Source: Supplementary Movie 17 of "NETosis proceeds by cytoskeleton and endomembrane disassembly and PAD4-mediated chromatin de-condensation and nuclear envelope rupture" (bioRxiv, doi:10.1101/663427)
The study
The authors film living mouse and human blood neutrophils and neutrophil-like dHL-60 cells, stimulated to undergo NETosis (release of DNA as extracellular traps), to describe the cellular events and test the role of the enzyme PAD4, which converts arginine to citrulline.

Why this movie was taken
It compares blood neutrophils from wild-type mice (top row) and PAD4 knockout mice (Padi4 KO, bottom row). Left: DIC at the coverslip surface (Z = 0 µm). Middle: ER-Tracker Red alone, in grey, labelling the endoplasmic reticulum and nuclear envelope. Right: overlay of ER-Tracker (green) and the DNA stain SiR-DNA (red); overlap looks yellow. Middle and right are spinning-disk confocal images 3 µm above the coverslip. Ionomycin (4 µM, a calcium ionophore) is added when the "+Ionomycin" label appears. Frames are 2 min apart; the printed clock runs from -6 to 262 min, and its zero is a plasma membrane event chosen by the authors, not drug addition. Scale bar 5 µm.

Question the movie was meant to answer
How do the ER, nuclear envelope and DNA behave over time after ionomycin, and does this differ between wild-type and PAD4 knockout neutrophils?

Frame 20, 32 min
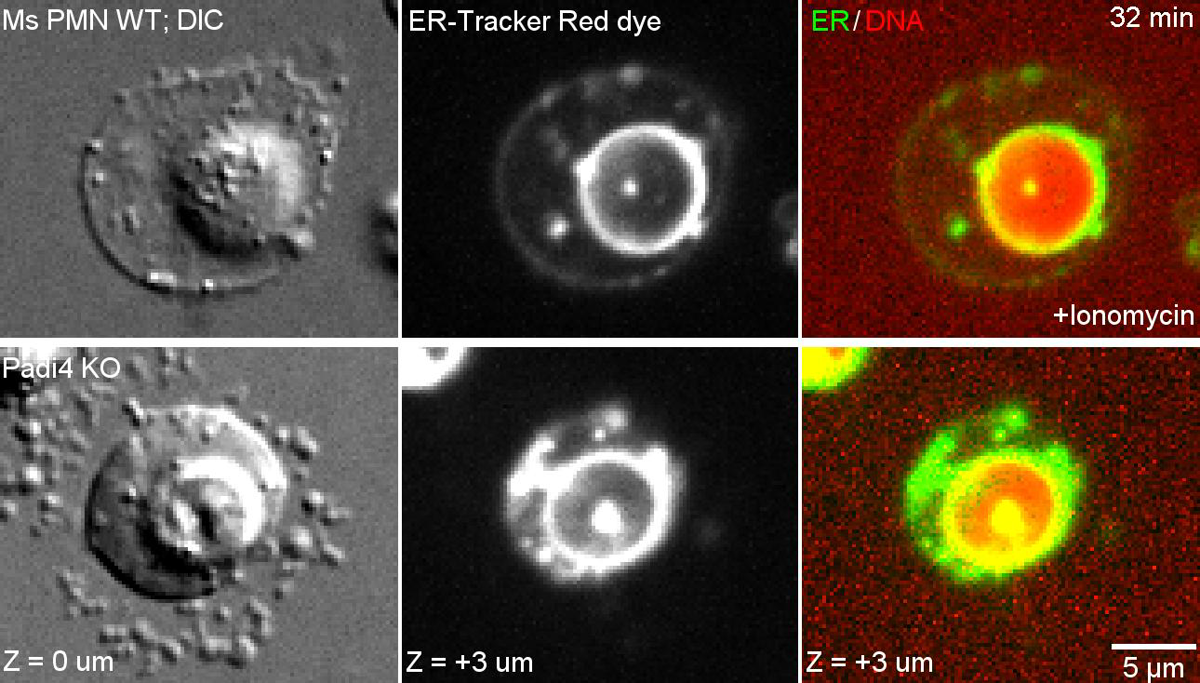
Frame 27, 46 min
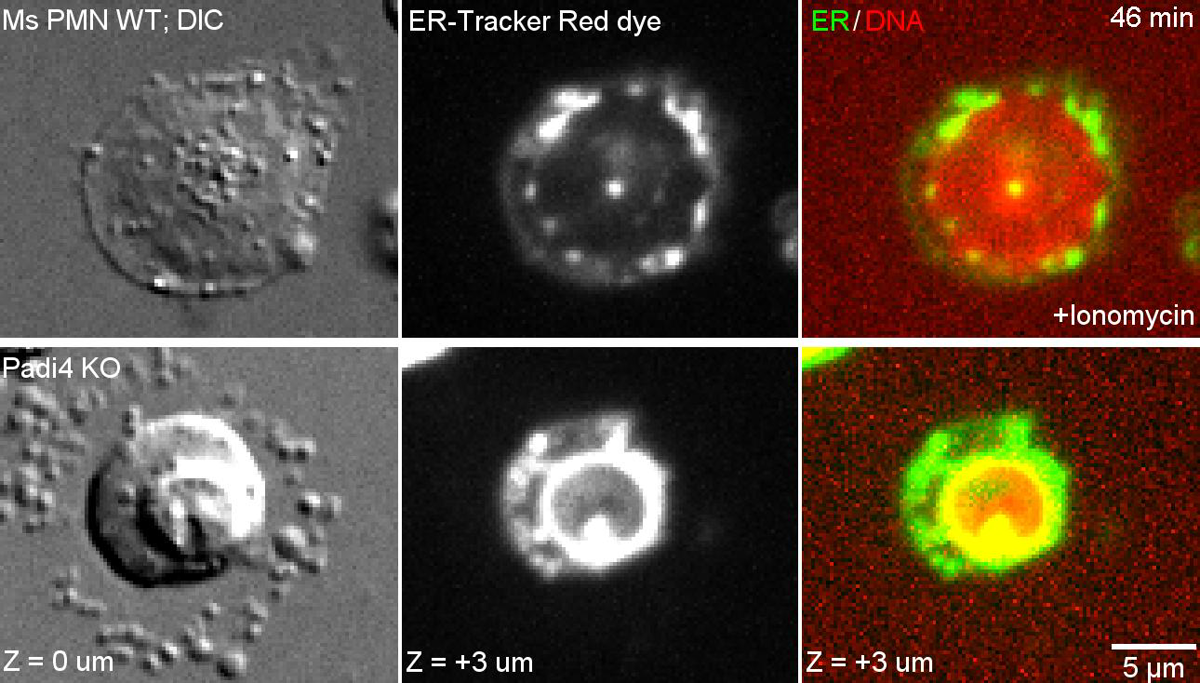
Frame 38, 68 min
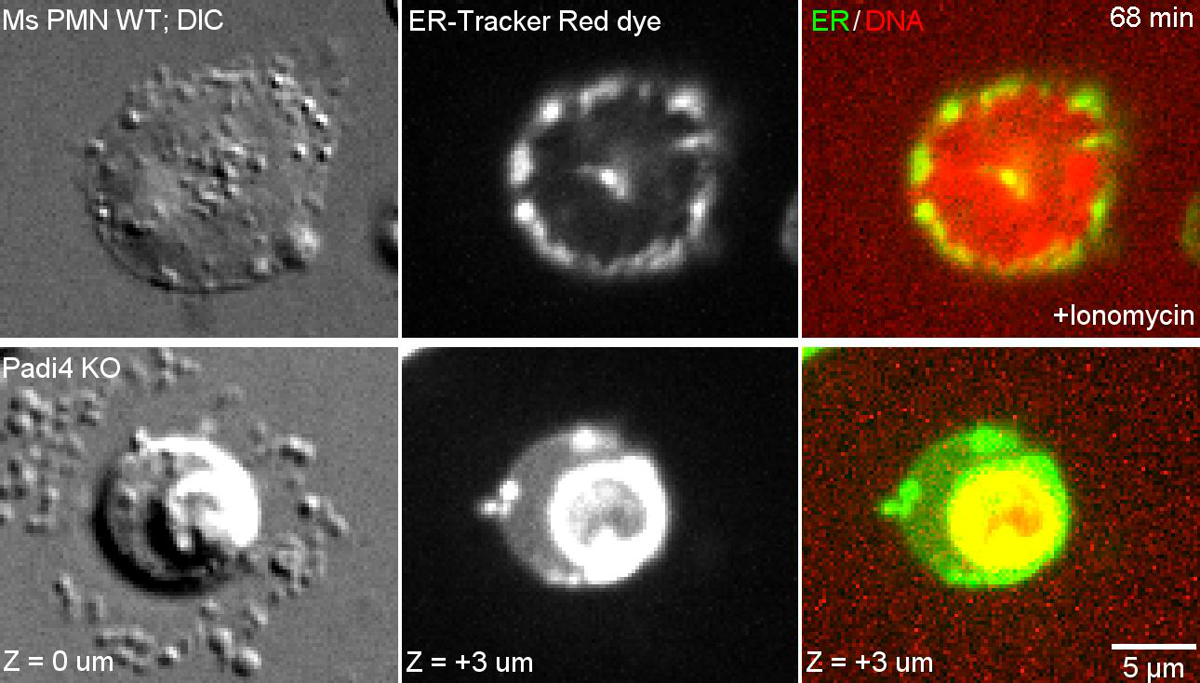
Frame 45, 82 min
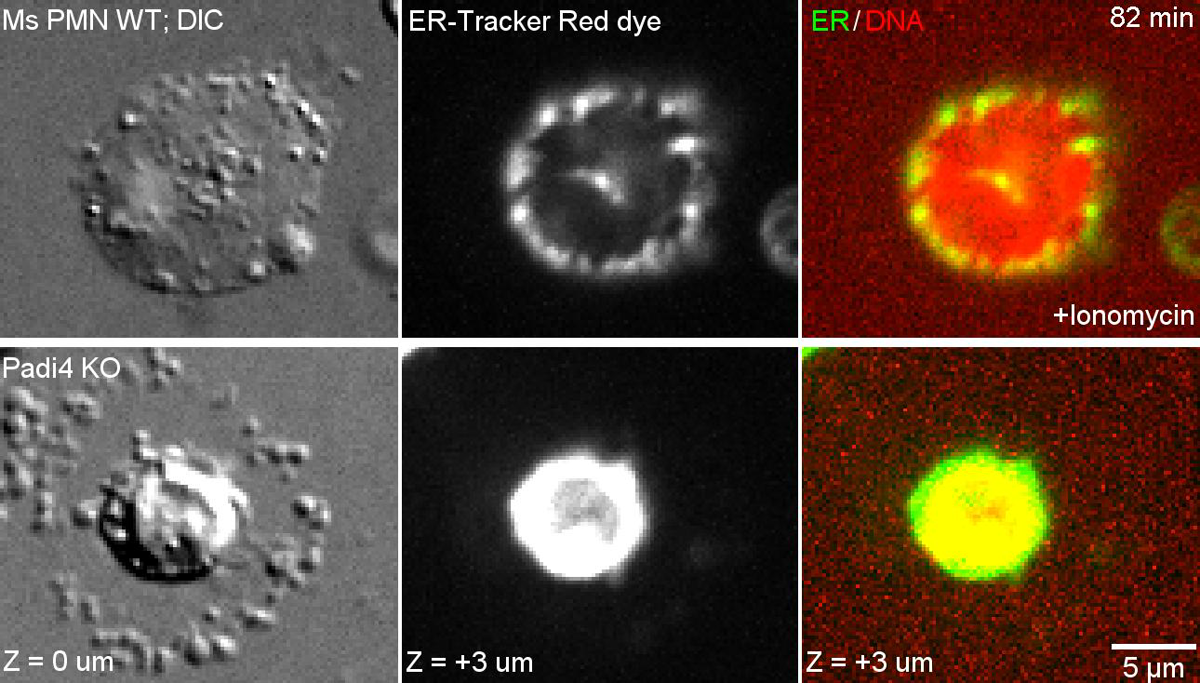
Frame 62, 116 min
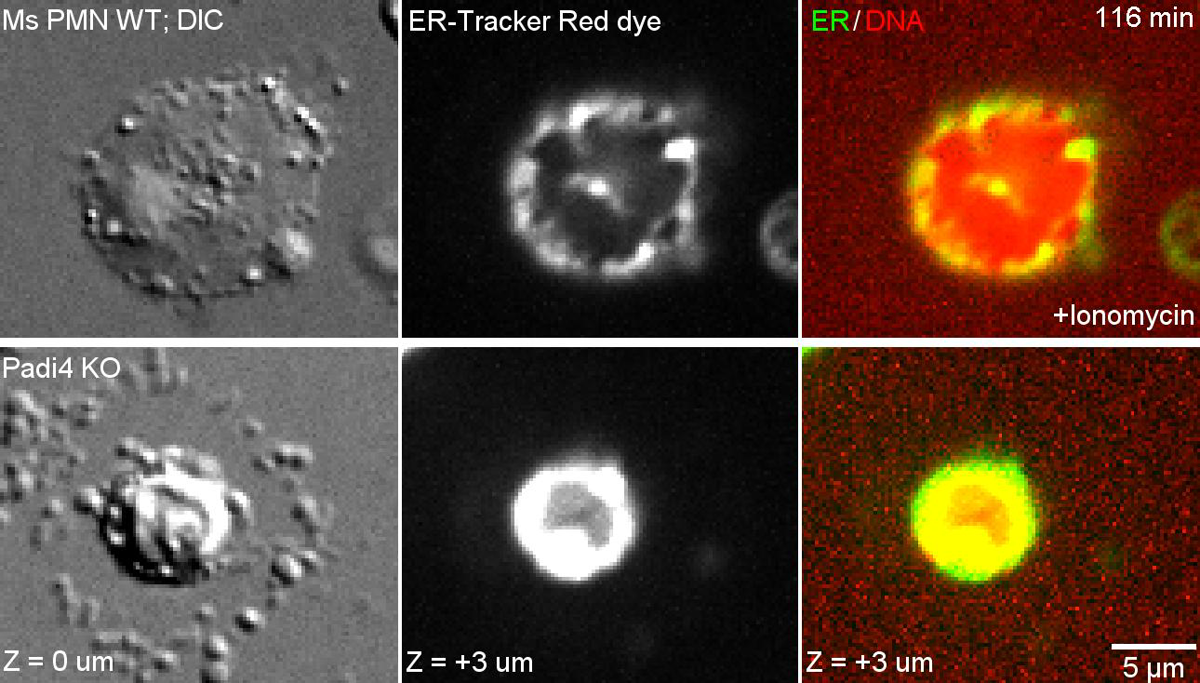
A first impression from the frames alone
Knockout loses its peripheral cytoplasm in one 2-min step without releasing chromatin. Seen: the crescent of diffuse ER signal and the smooth DIC dome present at 68 min are gone at 70 min; the cell becomes small and rough and an ER-bright body detaches. DNA stays compact for the remaining three hours. Inference: this looks like lysis or loss of a large bleb, so plasma membrane failure may be separable from nuclear rupture, with the cell diverted into a necrotic-like death when PAD4 is absent. If so, knockout cells could score as dead with impermeant dyes without making traps.

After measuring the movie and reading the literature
Knockout neutrophil empties abruptly but keeps its DNA
About 70 minutes after it began shedding vesicles, one neutrophil lacking PAD4 abruptly collapsed, most likely by leaking through its outer membrane, while its DNA stayed packed; cells with PAD4 collapse in the same way, and the source paper already reports and counts leakage without PAD4.

Two limits come first. The movie contains no cytosolic or impermeant marker, so leakage in this cell is inferred. And the test that a special knockout death needed, absence from wild-type cells, came out against it.

The event itself is real, in one cell. Between 68 and 70 minutes the knockout neutrophil loses its smooth, strongly shadowed dome and its crescent of cytoplasmic ER signal, leaving a smaller, rough body. ER-positive area falls from about 91 to 78 square micrometres in one interval and then to about 60 over 20-40 minutes; the DIC footprint follows. Nearby debris stays sharp and moves at most 0.24 micrometres, so drift or refocusing does not explain it. DNA area rises slightly, from 36.5 to 41.5, and settles near 39-40 until 262 minutes. The same measure catches the wild-type nuclear rupture as a jump from 51 to 92. The ER-bright body protrudes before the step and is too small to be the lost cytoplasm.

The best reading is that the plasma membrane gave way and cytosol escaped while the nucleus held. Other PAD4-deficient cells in the paper support it: one takes up 10 kDa dextran with a compact nucleus (Fig S4H), and one loses soluble mEmerald with its DNA retained (Fig 7D). A sealed cell retracting is not formally excluded, and contraction clearly contributes.

The proposed diversion by PAD4 loss does not hold. An abrupt collapse occurs in 2 of 3 PAD4-deficient cells and in 2 of 3 wild-type cells across Movies 16, 17 and 19. The Movie 16 knockout fades gradually and leaves a spread outline. The Movie 19 wild-type cell collapses while its DNA is still compact, so membrane failure before DNA release belongs to the ordinary path. These counts are small and mix mouse neutrophils with dHL60 cells.

The source paper already holds the conclusion. It defines permeabilization as loss of peripheral DIC contrast, cites this movie, and states that permeabilization is independent of PAD4 while decondensation, nuclear rupture and release need it. Fig 5C plots permeabilization in nearly all of 342 knockout cells with almost no DNA release, and Fig 5I prints this very cell before and after. That knockout cells would stain dead without making traps follows from this, though it was not tested here. Sudden rupture and contraction are also known from pyroptotic macrophages (PMC6294780).

What remains is a description of how abruptly one cell shrank.

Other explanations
1) Shrinkage or retraction with a sealed membrane, about 0.10. For: contraction, continuing about 20 min. Against: sudden loss of relief, rough remnant, marker data from other PAD4-deficient cells. Not formally excluded. 
2) Loss of one large bleb, about 0.03. For: a body protrudes at 68 min and separates by 72. Against: far smaller than the lost crescent; the whole perimeter changes. 
3) Focus, drift or splicing, under 0.02. Debris sharp, shift at most 4 px, DIC and fluorescence change together and for good. 
4) A lytic programme used only without PAD4, about 0.03 (concerns cause, so can coexist with leakage). Against: 2 of 3 wild-type cells collapse too, and Fig 5C scores wild-type permeabilization near 88%. Inhibitors of other death routes were not tested.

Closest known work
Nearest: source preprint 10.1101/663427, opened: same KO permeabilization without NET release; what is left is only a description of this one cell's abrupt contraction. 
PMC7132277 (published version): tried, not available. 
PMC6294780, opened: pyroptotic macrophages swell, rupture suddenly, then contract with nuclear condensation; different cell and trigger. 
PMC6817590, opened: ionomycin chromatin decondensation needs PAD4 and calpain; no membrane-collapse imaging in the passages read. 
PMC5095114, opened: review calling ionophore-induced DNA release a PAD-dependent mimic of NETosis and stating it is unknown whether membrane rupture is needed. 
PMC6138659: search result only, not opened.

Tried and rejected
First scale-bar detection picked a border; areas redone in a check. A fixed crescent ROI showed no step (it mixed vesicles and bright core) and was replaced by a segmented zone. Movie 16 KO frame 91, the largest late jump, is a stage or focus shift: cell, neighbour and debris move together and relief barely changes, so it is not a repeat. Movie 16 KO relief area falls gradually (51 to 27 um2), with no one-frame step at z=0; its footprint measure jumps when the thin outline drops below threshold and is not used. A KO-only reading was rejected. Not testable here: membrane integrity, lytic-route inhibitors, seconds-scale kinetics.

